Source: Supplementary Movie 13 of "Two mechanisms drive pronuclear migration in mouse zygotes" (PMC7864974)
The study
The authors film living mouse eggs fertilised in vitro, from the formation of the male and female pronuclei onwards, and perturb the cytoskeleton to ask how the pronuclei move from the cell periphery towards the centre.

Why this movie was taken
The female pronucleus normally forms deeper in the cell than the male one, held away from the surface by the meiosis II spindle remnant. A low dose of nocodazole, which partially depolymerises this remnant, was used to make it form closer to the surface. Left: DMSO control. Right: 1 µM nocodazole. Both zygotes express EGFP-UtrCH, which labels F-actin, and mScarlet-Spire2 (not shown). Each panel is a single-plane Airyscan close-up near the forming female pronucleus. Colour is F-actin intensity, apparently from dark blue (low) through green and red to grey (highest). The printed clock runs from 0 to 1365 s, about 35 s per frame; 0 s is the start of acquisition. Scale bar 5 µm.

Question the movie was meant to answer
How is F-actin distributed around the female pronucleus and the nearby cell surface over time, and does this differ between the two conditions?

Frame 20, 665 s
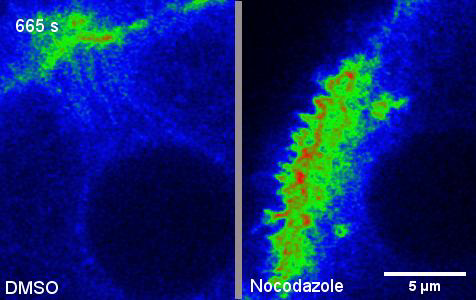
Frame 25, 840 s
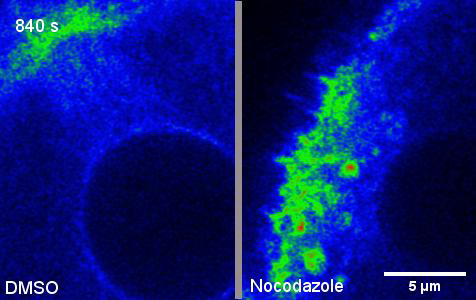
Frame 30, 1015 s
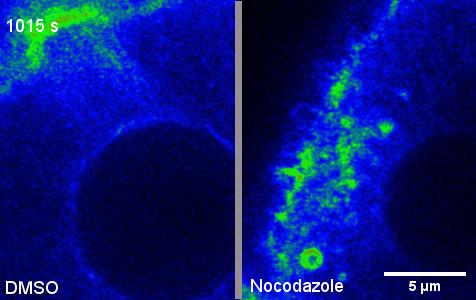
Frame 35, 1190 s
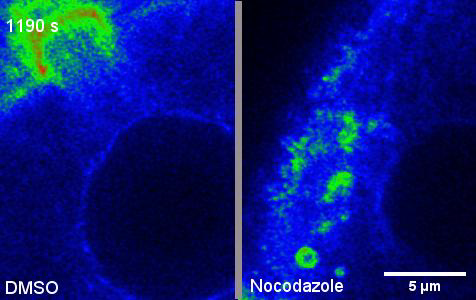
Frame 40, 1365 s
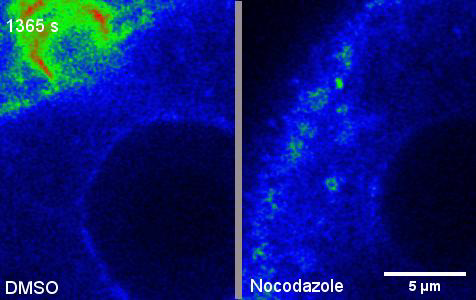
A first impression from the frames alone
The same few sub-cortical sites light up with F-actin repeatedly, as if long-lived structures are re-coated. The notes mostly treat these as brief foci, but followed by position they look like a few lasting sites. A compact bright focus at 840 s is still traceable as a focus or clump at about 875–945 s, 1050 s, 1120–1155 s, 1190 s and 1225–1260 s, is faint at 1295 s, and is a small hollow ring at 1365 s. Over that time it drifts only about 1–1.5 µm, downward and outward. Two neighbouring sites nearer the upper flank also keep roughly the same places from 1120 to 1295 s while switching between rounded, bright, diffuse and faint. Inference: membrane-bound structures (vesicles, retrieved membrane or trapped folds) gain and lose an actin coat several times. Repeated actin coats are known on macropinosomes and endosomes in other cells. Structures bobbing through the focal plane could look similar, although position is retained across several cycles.

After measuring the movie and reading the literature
Lasting actin bodies, some brightening more than once
In newly fertilised mouse eggs, small actin-rich bodies under the surface near a departing pronucleus last for minutes, and four of nine followed here dimmed and brightened again, although movement through the focal plane could look the same.

The test that would settle this cannot be run: there is no z-stack, membrane dye or Spire2 channel, so a body moving through the focal plane could imitate one gaining and losing actin.

As a pronucleus leaves the egg surface, the actin cap behind it breaks up and bright foci remain below it. The source paper calls them patches, transiently detected. Are they unrelated brief events, or lasting bodies?

They last. In the nocodazole zygote, one focus is followed in 16 of 16 frames from 840 to 1365 s, moving 1.5 µm. Peak linking gave up to 15 hits of 16, against an average best of 7 when positions were shuffled, and never 15 in 2,000 trials. Lasting bodies or rings also appear in Movies 7 and 8, neither treated with nocodazole.

Repeated brightening is more limited than the first reader wrote. Requiring a fall and a recovery of 30 units, 2 of 5 bodies in Movie 13 pass; the two named neighbours do not. Site A falls from 60 to 21, recovers to 53, drops to 12 and returns to 39 as a small hollow ring. Only the second dip is near background, and its last rise just misses the criterion. Part of the late dimming is shared by other sites.

Movie 7 gives the strongest case. One body, sampled every 17 s, has summed signal 286, 778, 457, 1025 and 312 over 442 s, then a small third rise, while cortical signal is steady and a neighbour changes oppositely. The neighbour shows a marginal second rise. The largest bodies do not cycle: 0 of 3, including the Movie 8 ring, which mostly declines. In all, 4 of 9 bodies re-brightened, in 2 of 3 zygotes. They were picked for being traceable, so this is not a frequency.

I favour lasting, probably membrane-bound bodies, some of which gain and lose actin. Persistence is seen; membrane and mechanism are inferred. Axial bobbing remains a serious rival because area and brightness fall together, and contacts between bodies could explain some recoveries.

The figures show the foci, and the model shows no such bodies. The nearest opened work describes macropinosomes with one transient actin coat and actin cycling among mitochondria. What is left as new is recurrence on one body in a mouse zygote. Ten searches found no such report, but they cover only open papers. Fast z-stacks with a membrane dye and Spire2 would decide.

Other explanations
1. Single bodies bobbing through the plane with constant actin, about 30%. For: single plane; brightness and apparent area fall together. Against only a whole-field version: A and the large ring are not positively correlated over 840-1260 s (-0.50), and Movie 7 neighbours move oppositely. Individual bobbing is not excluded.
2. Contact, fusion or splitting supplies new actin, about 12%. For: Movie 7 bodies bud and touch; A is elongated at 1190-1260 s.
3. Different foci in succession at one place, about 8%, mainly for B and D. For: two or three foci crowd at B at 1120-1155 s. Against for A: shuffle test.
4. Bleaching, cap loss or display clipping. Explains the shared late decline and caps the Movie 7 peaks, but cannot make recoveries.
5. Nocodazole artefact. Unlikely for lasting bodies: they occur without nocodazole in Movies 7 and 8.

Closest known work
PMC7864974 (source, opened): the same foci, called transient patches. Left as new: several last many minutes and some re-brighten.
PMC8590015 (opened at passages), the nearest in mechanism: new macropinosomes near the plasma membrane carry a dense actin coat with one transient peak, then shed it; Phafin2 comes in two phases. Same: actin-coated vesicles under an actin-rich cortex. Different: other cells, one actin peak. Left as new: more than one rise on the same body, in a mouse zygote.
PMC5056443 (opened at passages): actin associates with mitochondrial groups in HeLa cells for about 3-5 min, then moves to others. Same: minute-scale assembly and loss. Different: not repeated on one small body.
PMC4359923, PMC4686765 (abstracts only): actin coats on fused secretory vesicles. PMC6531442 (abstract only): cortical granule exocytosis in mouse eggs.
From memory, not opened and not used as evidence: repeated actin assembly on epithelial phagosomes (Yam and Theriot, 2004); actin coats on Xenopus cortical granules (Sokac and Bement).

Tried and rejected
That all sites re-brighten: rejected, 2 of 5 in Movie 13.
That large rings cycle: 0 of 3.
Whole-field focus shift as the sole cause: disfavoured. Correlations over 1050-1260 s have n = 7 and are too noisy to use.
Independent fluctuation of Movie 13 sites: not supported, since the late decline is shared.
Failed measurements: the first Movie 8 ring track lost its target; the repeat holds to about f26, after which the ring is still seen by eye to about f36. An early large-body track in Movie 7 merged with the small body. A pronucleus-edge focus measure gave no usable output.
A regular rhythm: not claimed; too few cycles.

